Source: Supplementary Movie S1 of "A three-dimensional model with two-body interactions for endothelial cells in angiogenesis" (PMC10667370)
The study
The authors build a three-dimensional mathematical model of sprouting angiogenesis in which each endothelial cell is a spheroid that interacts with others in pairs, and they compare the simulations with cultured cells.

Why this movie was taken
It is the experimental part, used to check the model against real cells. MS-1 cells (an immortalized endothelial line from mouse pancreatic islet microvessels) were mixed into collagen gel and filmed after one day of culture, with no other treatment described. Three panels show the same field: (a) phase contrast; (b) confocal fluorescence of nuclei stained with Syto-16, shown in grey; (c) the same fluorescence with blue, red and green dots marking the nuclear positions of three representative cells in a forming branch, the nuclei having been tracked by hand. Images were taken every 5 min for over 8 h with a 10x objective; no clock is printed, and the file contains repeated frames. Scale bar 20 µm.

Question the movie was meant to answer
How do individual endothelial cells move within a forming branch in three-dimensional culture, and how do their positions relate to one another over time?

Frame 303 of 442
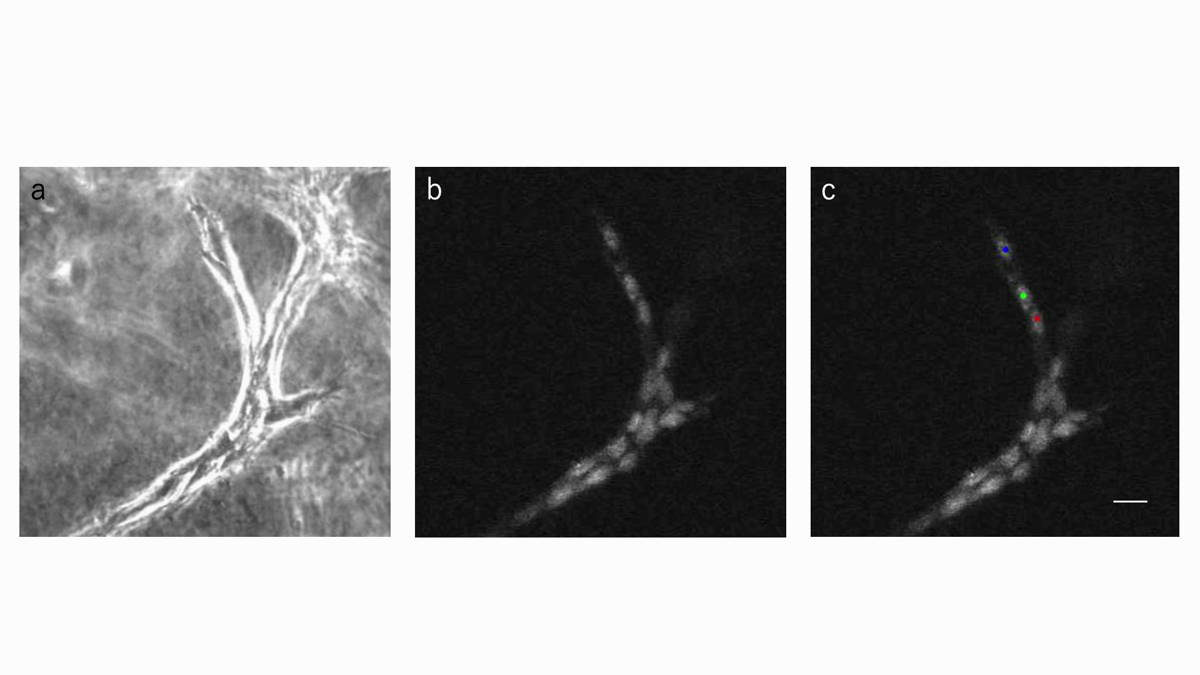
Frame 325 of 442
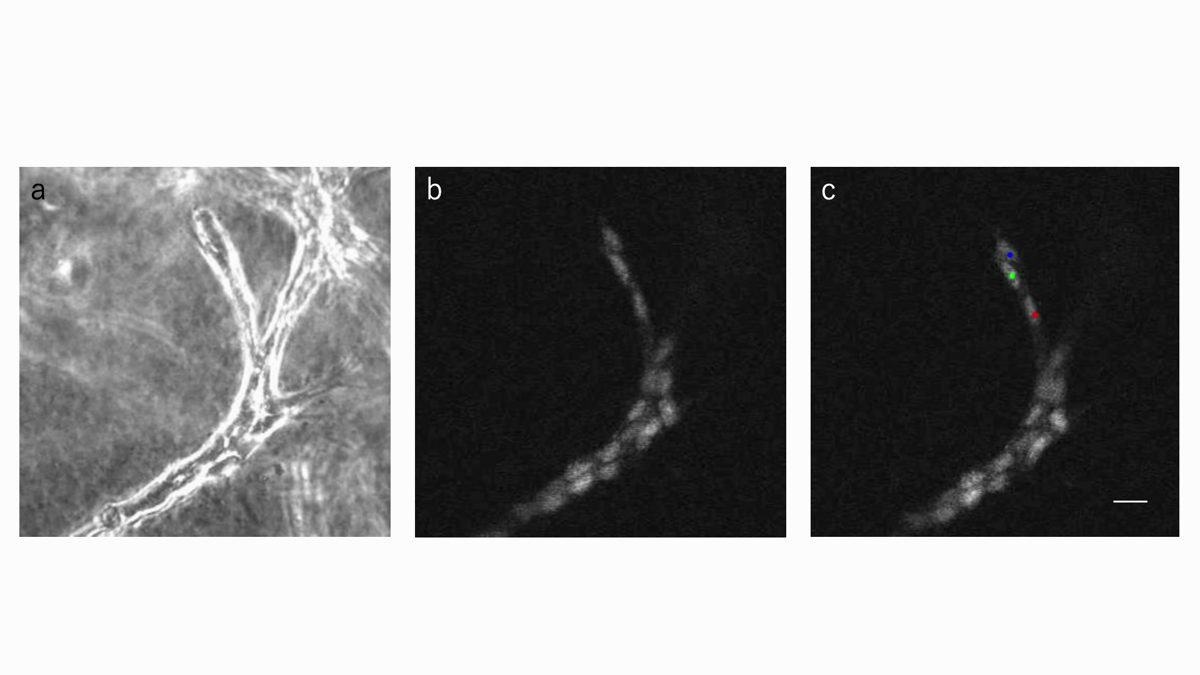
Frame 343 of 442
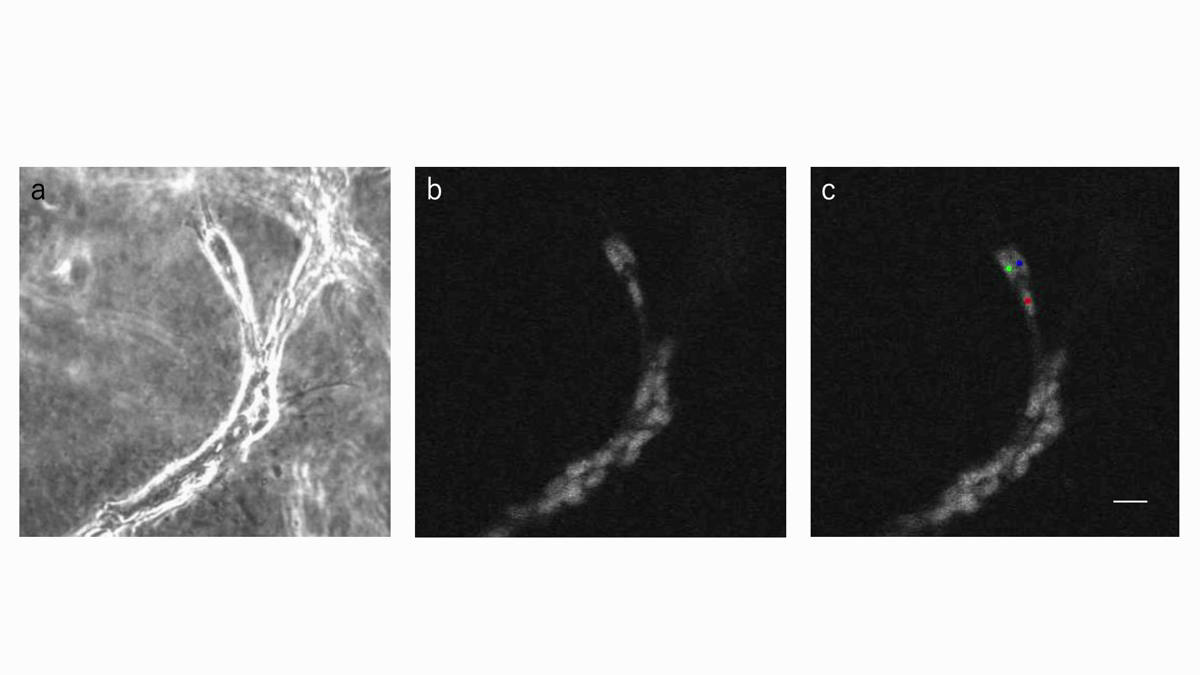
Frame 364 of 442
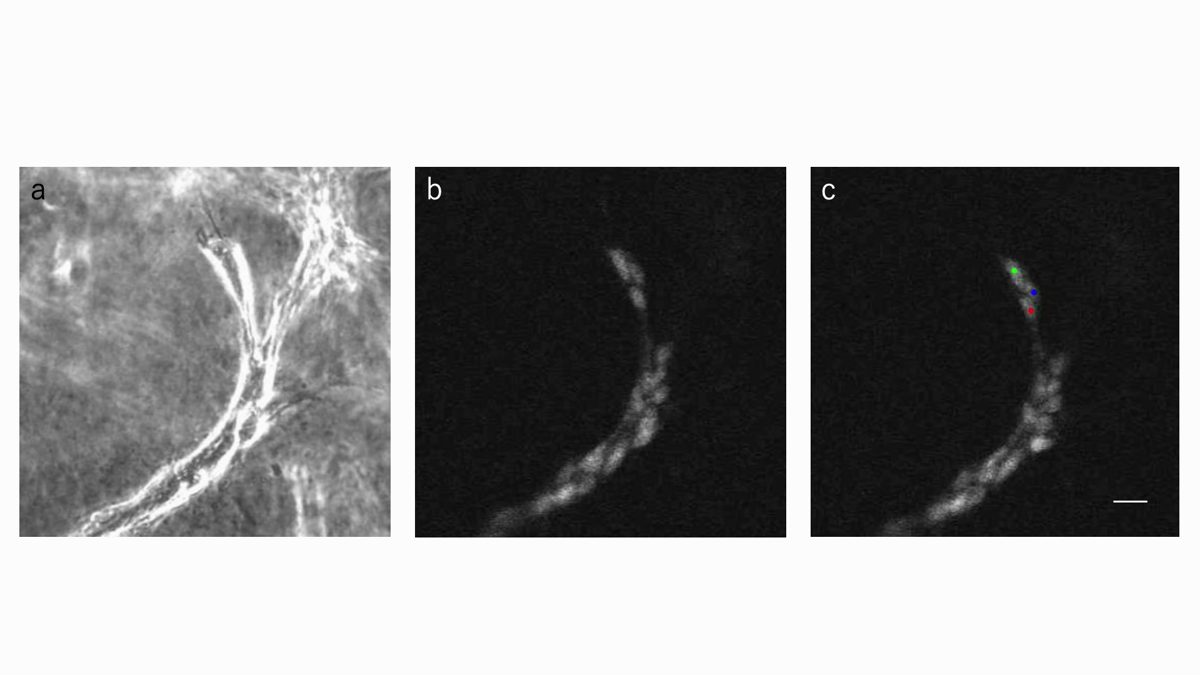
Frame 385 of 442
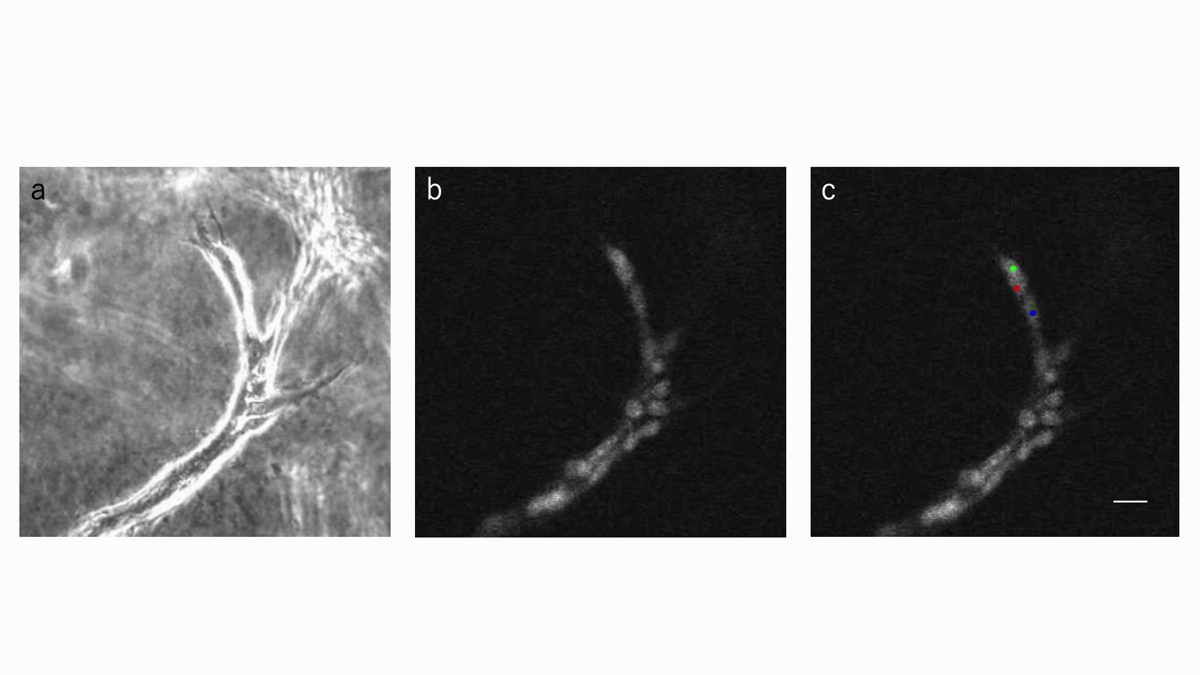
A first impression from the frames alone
The tip changes occupant by loss of position during retraction. Seen: the first and second nuclei come side by side as the front rounds and withdraws. The former leader then slides stalkward while the second nearly holds its place and becomes foremost. Established: tip exchange in sprouts is usually discussed as competition to move forward. Inference: adhesion retention during collapse could decide rank, giving a different selection rule. Nuclear shuttling inside a cell whose protrusion remains at the front is an alternative.

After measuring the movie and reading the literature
Vessel-sprout leader falls back as follower draws level
In the one leader change filmed in this vessel-like branch, the second cell first climbed up beside the front cell, which then slid back toward the base as the tip shrank and kept going when the tip regrew, much like a leader U-turn already described.

This movie contains one branch and one change of leader, so it cannot establish a rule. The tests that would decide the cause, membrane and adhesion labels and many exchanges, cannot be run on it.

The exchange itself is there. The blue-marked nucleus leads at frame 325, lies beside the green one around 338-346, and is well behind by 364. A fit to the unmarked fluorescence agrees with the hand-placed dots, and the follower nucleus stays brighter throughout, which argues against a label swap. In the chosen window the leader loses 26-28 µm, the follower ends within 3 µm of its start, and the front withdraws about 12 µm.

The window starts late, however. In the 50 minutes from frame 290 to 333 the follower climbed about 20 µm while the leader hardly moved, closing the gap from about 29 to 8 µm. It went on forward to frame 346 before slipping back. The former leader moved back 32 µm during withdrawal, then a further 14 µm while the front regrew 16 µm, ending behind the third nucleus. Loss of position during collapse is therefore only part of the event.

Counts cut both ways. Only 1 of 4 withdrawals of at least 5 µm changed the leader, which shows that withdrawal is not sufficient. But the single withdrawal of at least 10 µm is the one with the exchange. Close approach is not sufficient either: at frames 91-97 the follower was side by side with the leader, 6 µm behind, and then dropped back while the leader advanced. Leader reversal and front withdrawal began together, within the 5 min sampling, so neither can be called the cause.

The most economical account is an ordinary leader U-turn with overtaking. It has been described in aortic sprouts: the tip cell slows and moves backward right after the following cell comes close, and the follower then leads. Models also give backward-moving former leaders as a side effect of sprouting. The source paper shows this same exchange in Fig. 8e-g as cell mixing without analysing its sequence.

Still open are whether the old leader kept a process at the front, since a long fibre persists there, and whether withdrawal helps a close follower to take over. The latter rests on one event with and one without. I score it low.

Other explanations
1. Tip withdrawal, with retained adhesion, decides rank: about 13%. For: the only exchange falls in the largest withdrawal (1 of 1 at >=10 µm), and a close meeting without withdrawal left rank unchanged. Against: the follower's climb came first, the leader kept reversing during regrowth, and 3 of 4 withdrawals >=5 µm kept order, including frames 403-424, where blue/green/red fits fell 13.6/13.6/21.4 µm. Adhesions are not imaged.
2. Nuclear shuttling inside a leader that still owns the front: about 15%. For: only nuclei are labelled, and a long fibre on the right flank persists to frame 392. Against: the nucleus goes back more than 40 µm past two others, and the tip later narrows around the green nucleus. Not excluded.
3. Tracking, focus or drift error: about 5%. For: hand-placed dots lie up to several µm from nuclear centres; the fit was seeded from them; single confocal field. Against: brightness difference, visible nuclei in unmarked panel b, drift <=0.6 µm. Red identity near frames 368-372 is less secure.

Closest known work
PMC6594931 (opened; Sci Rep 2019, aortic explant sprouts) is nearest: a tip cell slows, then moves back to the base right after the following cell comes close, and the follower then acts as tip; U-turns are often coupled to tip overtaking, with about 70% of turning points in the tip region or near bifurcations. Same: sequence, place, outcome. Differs: explants with VEGF over 36 h; tip withdrawal is not discussed in the passages read. PMC4654812 (opened): models in which overtaken leaders migrate backward as a side effect of sprouting; it also summarises the Arima and Jakobsson experiments (originals not opened). PMC4961802 (abstract only): rearrangement as competition for the tip. Source PMC10667370 (opened). Left as new: only the coincidence of one exchange with a tip withdrawal.

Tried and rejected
Follower approach as a sufficient trigger: rejected by the frame 91-97 meeting. Withdrawal as sufficient: rejected by 3 of 4 withdrawals >=5 µm without a leader change. Dot-centred brightness as identity check: rejected because panels are offset. Blob peaks split and merged nuclei and served only as a rough check. Front positions are in panel b coordinates, so only changes are compared with dots. Repeated final frames excluded. Searches did not find the original Arima and Sugihara papers.

